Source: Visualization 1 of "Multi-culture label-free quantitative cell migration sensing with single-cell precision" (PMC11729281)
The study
The authors build a lensless holographic microscope that films three live cell cultures side by side, and test it by asking whether neuregulin-1 (0, 10 or 50 ng/ml) affects migration of mouse glial restricted progenitors (mGRPs).

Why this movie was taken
It is camera 1 of the three simultaneous recordings. The text gives it as the control culture, without neuregulin-1; the frames carry no treatment label, so this rests on the file order. Cells were passaged into a glass-bottom dish before recording. No stain or fluorescent marker is used. Grey level is reconstructed optical phase, each image computed from five holograms; by the authors' display convention cells appear darker than the background. Single panel, large field of view, one reconstruction every 5 min for about 68.5 h; the printed clock (h:min) runs from 00:00 to 68:20 in the frames seen. Scale bar 200 µm.

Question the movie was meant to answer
How do the individual cells and cell groups in this culture move and change over nearly three days, as a baseline for the treated cultures?

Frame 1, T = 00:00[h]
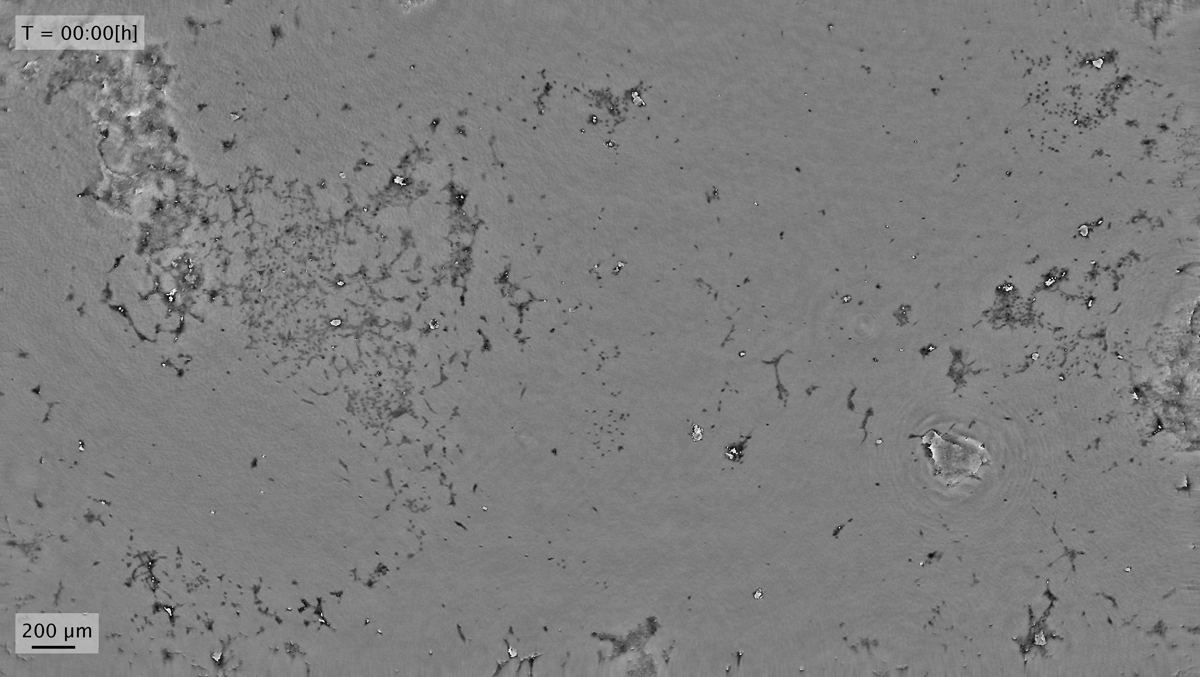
Mouse glial restricted progenitors are immature glia that can divide and, as known from other work, mature into astrocytes or oligodendrocytes. To migrate, such cells extend processes, grip the substrate through integrin adhesions, and use actomyosin contraction to pull the cell body forward. Neuregulin-1 can modify this through ErbB receptors, which signal to the cytoskeleton and to growth and survival pathways. If the file order holds, this dish has no added neuregulin-1, so it should show the cells' baseline motility and group behaviour. Contrast comes from optical phase delay, so cell thickness and density show but identity and signalling do not.

At the start the cells are attached but very unevenly spread. A large colony of small, closely spaced cells lies beside a thick, irregular mass, probably aggregated cells and matrix left from passaging. Cells in parts of the colony join into branching strands, while many at its lower margin are thin and elongated, a shape suited to crawling. Smaller groups and single cells sit across mostly bare substrate, leaving plenty of room to disperse. Compact bodies with bright centres are probably rounded cells or clumps too thick for the phase to be read reliably; some may be dead. One frame cannot show which cells are moving.

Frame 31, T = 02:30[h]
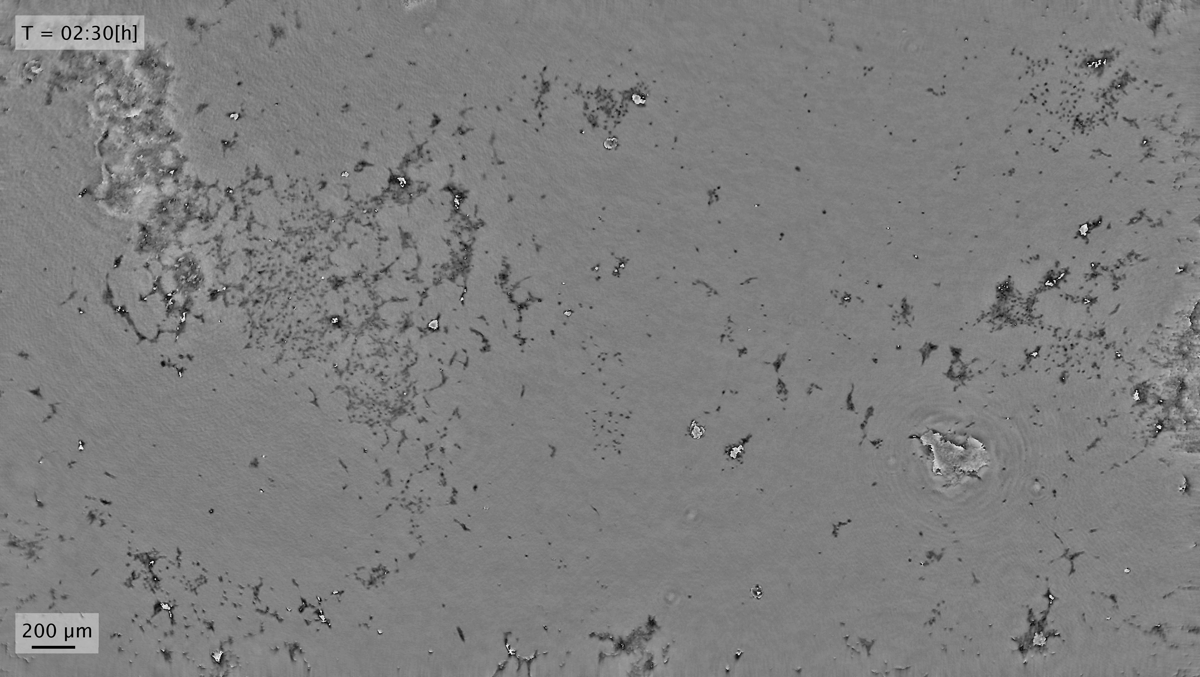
Over these two and a half hours the progenitors remodel locally, and the large colony does not yet disperse. It keeps nearly the same outline, and no front of cells advances onto the bare substrate. Inside it, cells shift relative to their neighbours, and some of the branching strands loosen into more separate small bodies. Cells there are probably extending and withdrawing processes, making and releasing contacts, so that movements in different directions largely cancel at the colony scale.

Small groups show this more clearly. Out on the open substrate, a strand about 180 µm long thins at its middle until it parts: its upper end draws into a compact body, while its lower end opens into several small bodies. It was therefore probably a chain of cells that let go of one another; whether a division contributed cannot be resolved here. At the left of the right-hand field, a tight patch about 100 µm across also begins to open as cells step off its margin. The large mass on the right starts to draw in its upper-right and lower edges, as contractile tissue pulling on weak adhesions would. The thick mass and the chain of cells curving below it stay in place, probably because they are firmly attached to each other and the dish.

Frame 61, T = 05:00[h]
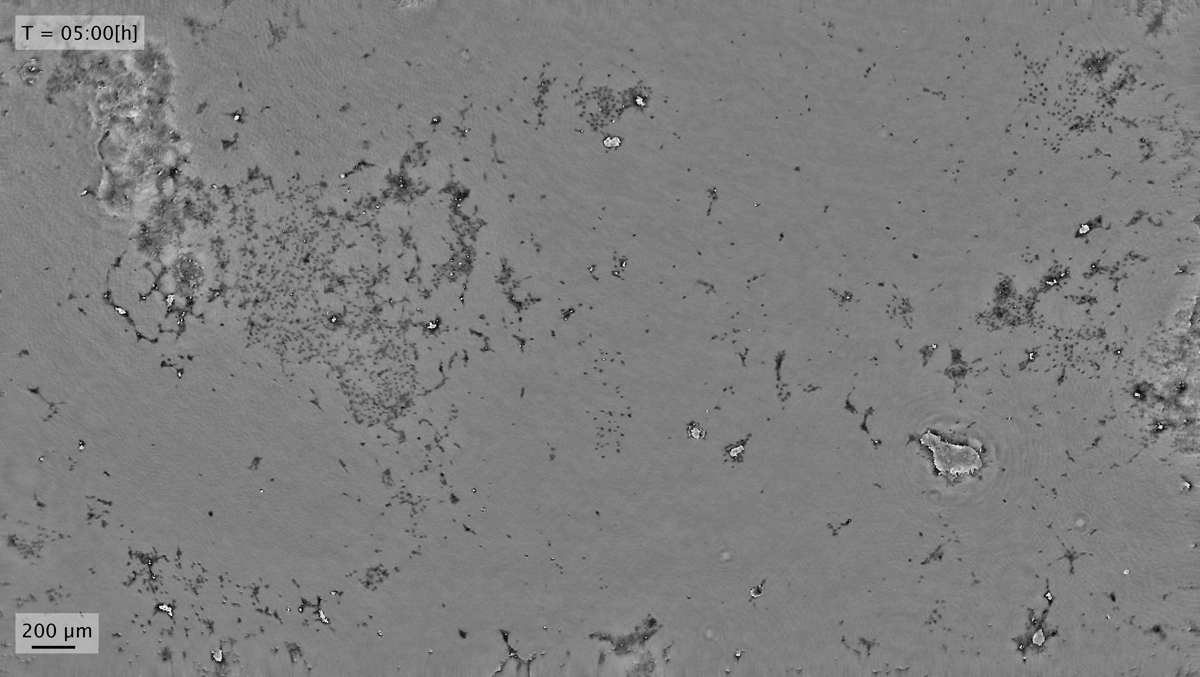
The progenitors keep rearranging locally, and some clumps now appear to flatten. Along the upper edge of the large colony, one clump gradually loses most of its bright, over-thick centre as its dark area broadens. A rounded body on the colony's right side likewise becomes a darker clump with short extensions. Cells there are probably strengthening integrin contacts and spreading onto the dish, although phase-reconstruction errors could exaggerate the loss of thickness.

This is not culture-wide. The body below the small upper group grows into a large, bright clump, and the large mass on the right keeps contracting: its lower and upper-right edges draw in until, by about 04:30, it forms a compact wedge with a neck at one corner. Cohesion under actomyosin tension, with edges peeling from the dish, would pull it together this way.

Inside the colony, strands loosen further and small bodies fill parts of some gaps, consistent with cells releasing neighbours and crawling short distances. Just above it, a compact body draws out into an elongated form reaching toward the neighbouring clump. At the left of the right-hand field, the tight patch opens into individual cells that move outward, so small groups can spread even though the colony's outer boundary and the curved chain hardly move.

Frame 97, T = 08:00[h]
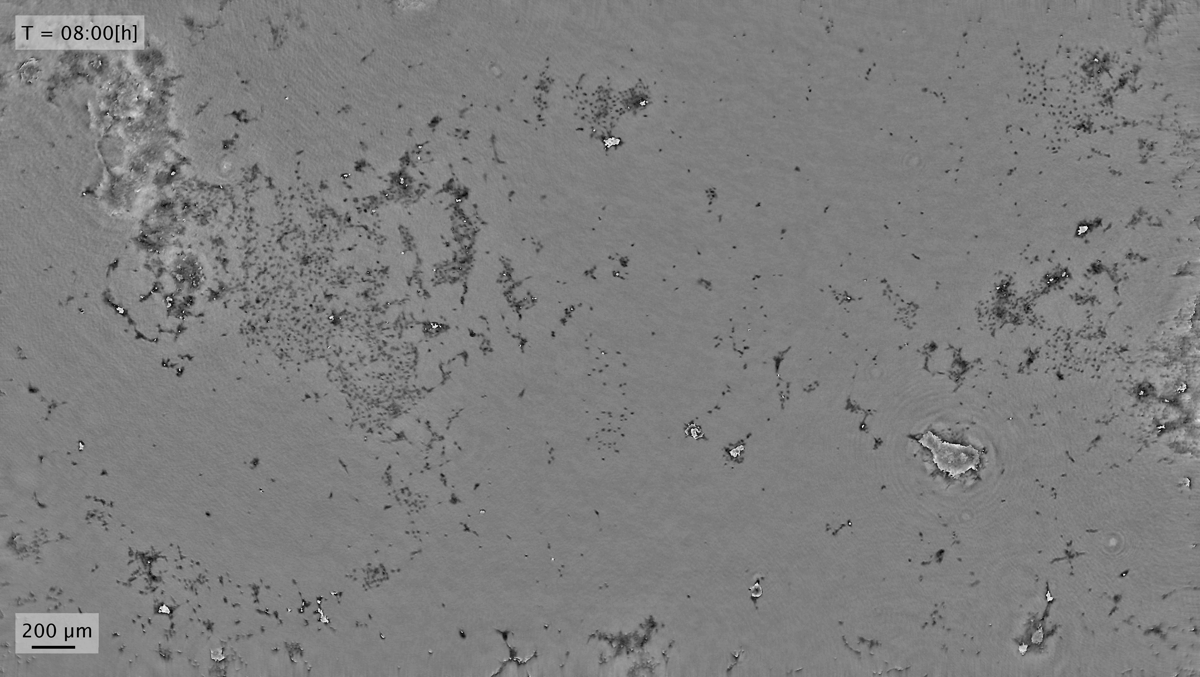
The progenitors are sorting into two arrangements within the large colony. In its left and lower parts, more strands break up into small, separate bodies, and the lower lobe becomes more evenly filled. Toward the upper right, cells stay in dense clusters around bare gaps. Related oligodendrocyte progenitors in the brain are known to withdraw filopodia that touch a neighbour's, which spaces the cells evenly (PMC5903643). Similar repulsion could act here, with stronger cell-cell adhesion holding the clusters together, but phase cannot test either.

Clump flattening continues. A clump above the colony darkens and puts out extensions, and one at the edge of the small upper group darkens more gradually. Cells there are probably settling onto the dish, while the bright body just below that group stays thick. In the right-hand field, a compact cluster loosens beside a widening gap, and the once-tight patch to its left keeps opening, its cells now standing apart as if repelling one another. The curved chain and the colony's outer limits hold, so in the colony cells are still redistributing locally.

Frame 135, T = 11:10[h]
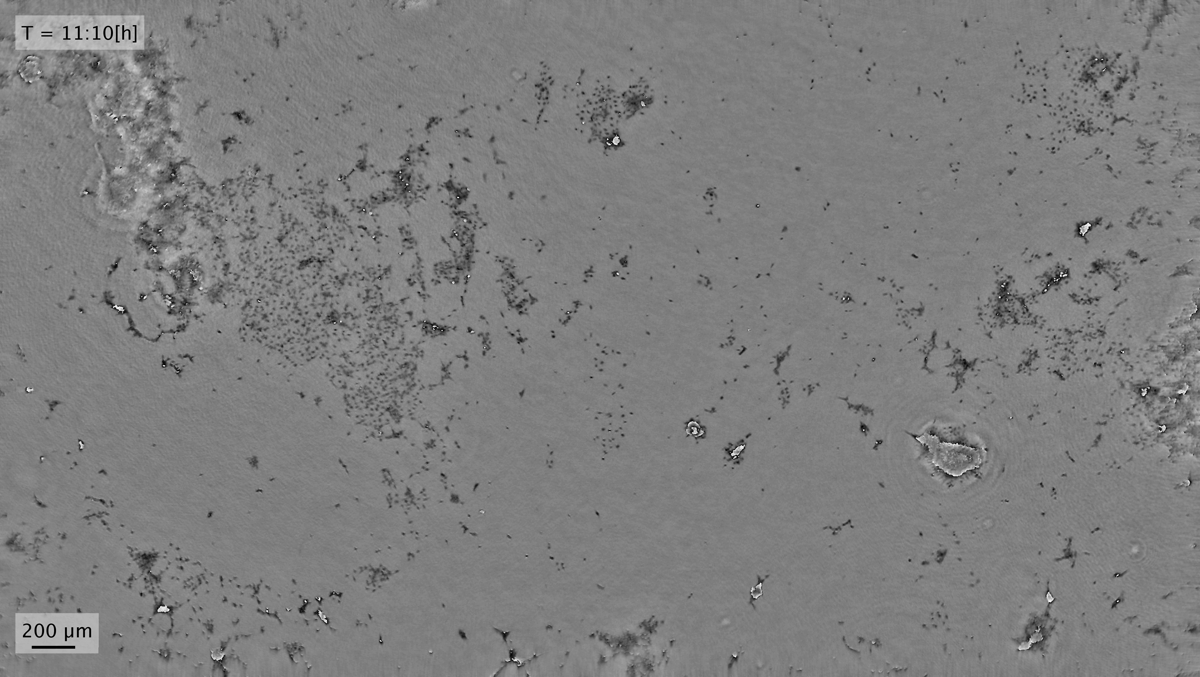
The progenitors continue to even out their spacing inside the large colony while its boundary stays almost fixed. Short strands in its centre and upper left give way to more single small bodies, and the lower lobe looks more uniformly packed. This gradual change, with no burst of movement, fits cells crawling short distances and releasing neighbours, possibly by the contact repulsion suggested earlier. Divisions could also add cells, but none can be identified at this scale. The dense clusters around the upper-right gaps persist, so their cells probably adhere more strongly to one another.

Small groups have more freedom to spread. The patch left of the right-hand field now covers roughly three times its starting area, and the small upper group has widened by about half, so their cells do move outward onto bare substrate, over about 100 µm or less.

The thick body below the small upper group, which had resisted flattening, loses much of its bright area as darker material surrounds it, consistent with cells beginning to spread there. The large mass on the right stays thick, though small bodies now lie around its edge. Nearby, two linked bodies part, and the upper one stretches into a long strand, probably after their contact fails. The curved chain still holds.

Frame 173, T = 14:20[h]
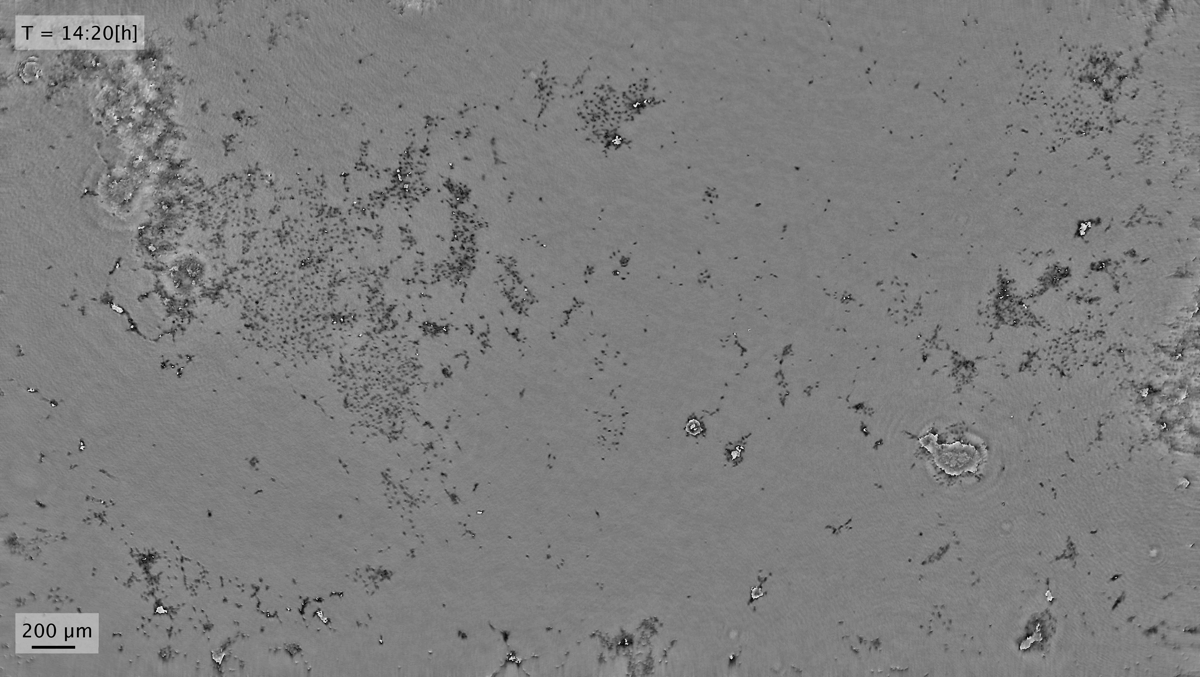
The progenitors in the dense upper-right clusters of the large colony begin to loosen, so cohesion there is weaker or less lasting than I suggested earlier. The tall cluster beside the gap broadens slightly and resolves into more separate bodies, while central and lower cells keep their scattered spacing. Cells are probably loosening contacts and crawling short distances. About 40% more separate bodies can now be resolved in the colony than at the start; flattening and separation could produce this rise without division, and phase cannot tell these apart.

At the lower end of the thick mass, irregular material draws back by about 12:40 into the rounded aggregate it had formed in the first hours, and holds that form to 14:20. Strong cell-cell adhesion and actomyosin tension could round it up, although detachment or a phase-reconstruction change could contribute. The nearby curved chain keeps its course but looks thinner along its lower arc by the end, perhaps as cells withdraw or stretch.

The thick body below the small upper group continues to lose bright area as darker material broadens around it, supporting gradual spreading. The colony boundary still barely moves.

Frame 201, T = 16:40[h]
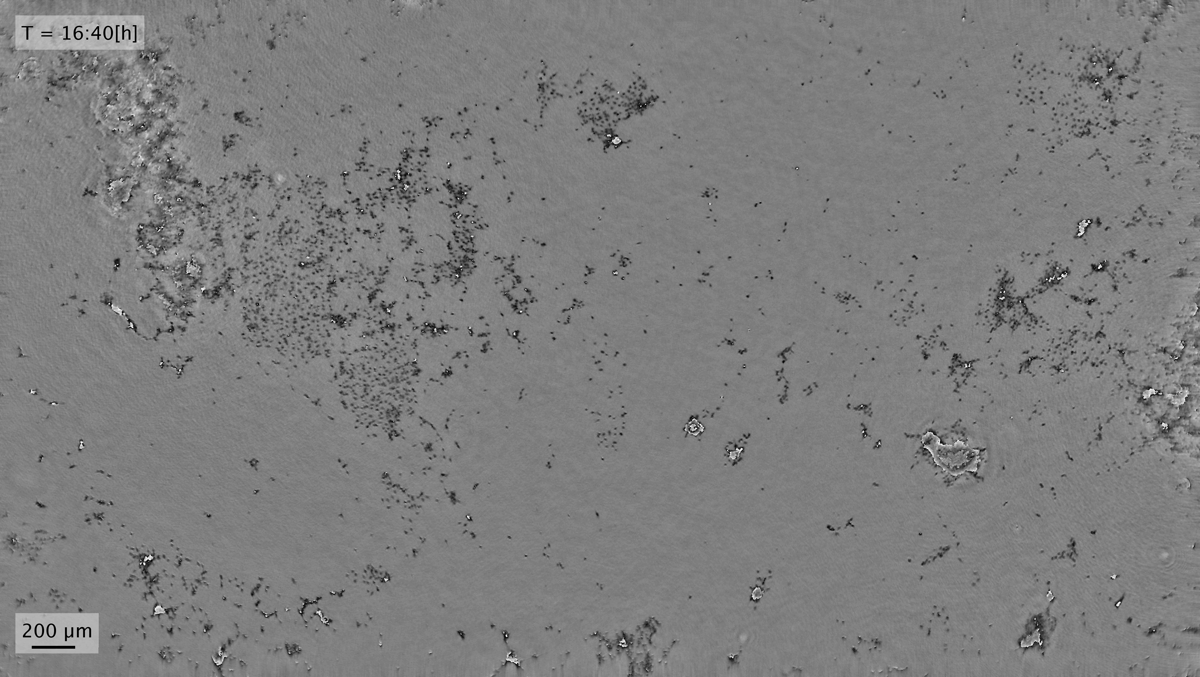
The progenitors now partly reverse the earlier loosening, with cells in several places drawing into tighter groups. In the upper and right parts of the large colony, cells gather into small dark clumps with clearer gaps between them, while the lower lobe stays evenly spaced. Clumps in the right-hand field and lower left also gain bright centres, a sign of thickening. Cell-cell adhesion and actomyosin contraction are probably outpulling spreading there, although a change in focus or reconstruction could exaggerate the change.

The rounded aggregate below the thick mass does not keep its shape, as I suggested it had: from about 15:30 it becomes smaller and irregular, with a bright patch. Between the mass and the colony, cells thin out and leave a sharper colony edge, perhaps by crawling away or retracting. The large mass on the right also contracts into a more angular form, consistent with internal tension or partial detachment. There is still no outward collective advance.

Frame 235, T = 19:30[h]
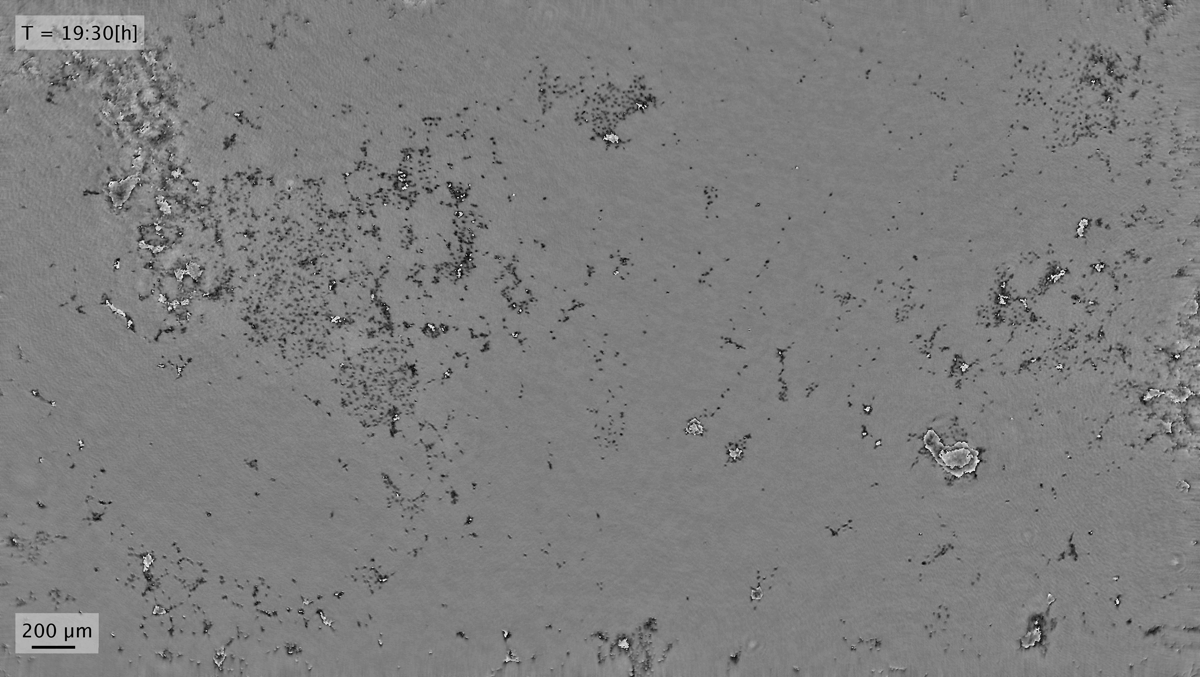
The tightening seen at 16:40 continues and now reaches the thick mass beside the large colony. In its lower half, loosely spread material draws into separate compact clumps with bright, over-thick areas and clearer substrate between them, visible by about 18:00 and stronger by 19:30. Cells there are probably pulling on one another through actomyosin while losing grip on the dish; dying or loosening material could shrink the same way. The rod-like left end of the curved chain stays thick while its lower arc thins further, as if cells withdraw or are stretched.

Progenitors in the colony also gather into a dense strand just above the lower lobe from about 18:00, although the lobe itself keeps its even spacing. In the right-hand field, the dense cluster breaks into smaller clumps, some with bright centres. The large mass below it keeps its neck at one corner but shrinks by about an eighth since 14:20, and a second phase contour appears inside the first, a sign that its centre is heaping up as its edges draw in. Contraction in such separate places argues against a purely local cause, though a shared culture or reconstruction change remains possible. The colony's outer limits still hold.

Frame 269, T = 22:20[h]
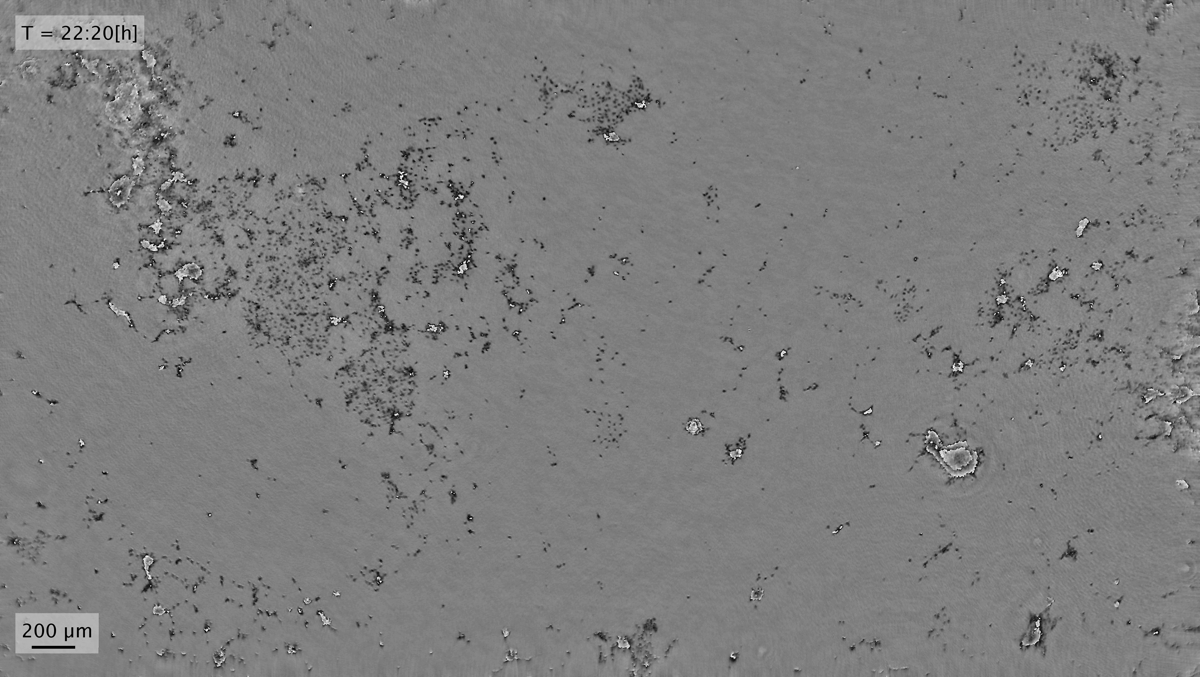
The contraction continues and now reaches deeper into the culture, as cells in the thick mass beside the large colony pull into fewer, more separate lumps. In its lower half, ragged bright patches become smoother and rounder with clearer substrate between them, and from about 21:00 its upper part also thickens into one broad bright body. Cell-cell adhesion with actomyosin tension would round aggregates this way, as surface cells maximize contact with neighbours; detaching or dying material remains an alternative.

In the colony's lower lobe, which had kept its even spacing, progenitors now begin to join into short strings and small clusters with gaps between them, clearest by 22:20. Contact repulsion, if it set that spacing, is therefore probably being outweighed by adhesion. On the open substrate, an elongated column of cells separates into a compact, brighter upper body and a small lower group. The colony's outer limits hold, so cells are regrouping over short distances without net spread.

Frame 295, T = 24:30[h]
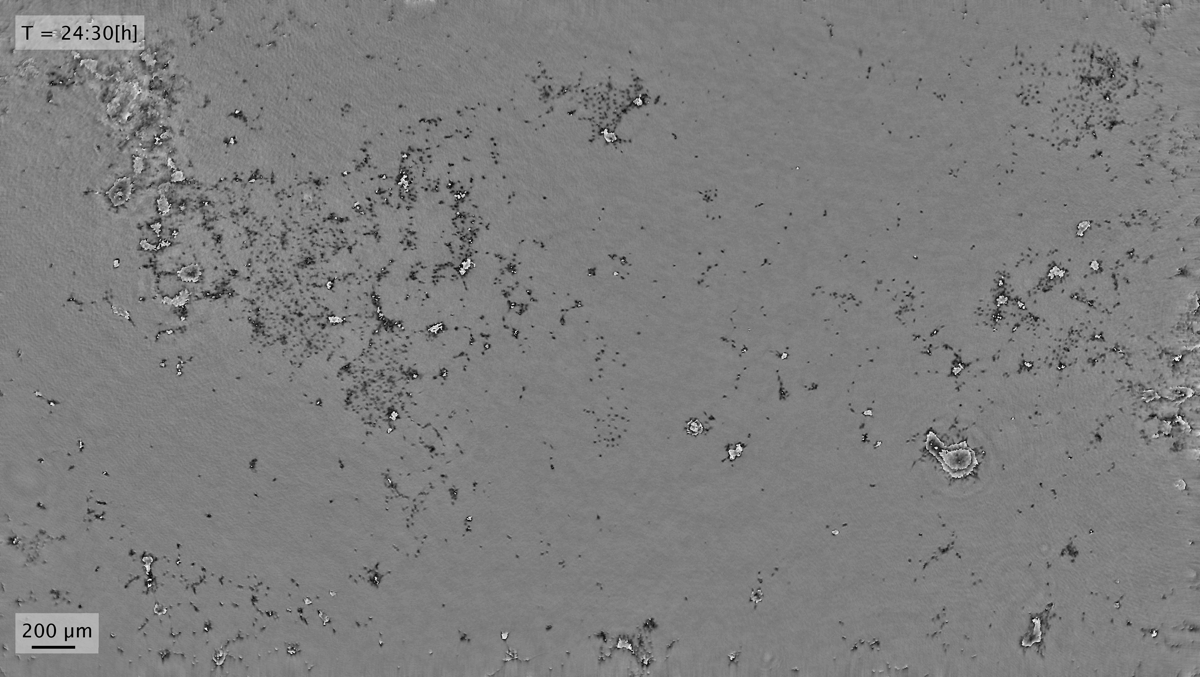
Compaction now shows most clearly in small, isolated groups, while the colony's contacts remain reversible. Above the colony, a dark clump draws into a smaller body with a bright, over-thick centre. On the open substrate, a branched clump pulls in its extensions, and in the right-hand field an elongated body shortens into a compact one. Cells there probably retract processes through actomyosin while holding their neighbours; loss of adhesion in stressed or dying cells would look similar.

Inside the colony, the dense strand above the lower lobe persists, but many cells in the lobe remain, or again become, separate bodies, so the clustering I described at 22:20 was at most partial. A looped chain beyond the colony's right edge keeps its shape, so some contacts last through the compaction. The rod-like left end of the curved chain, until now stable, shortens and dims by 24:30, perhaps as its cells draw together or some leave. The colony's outer limits barely move.

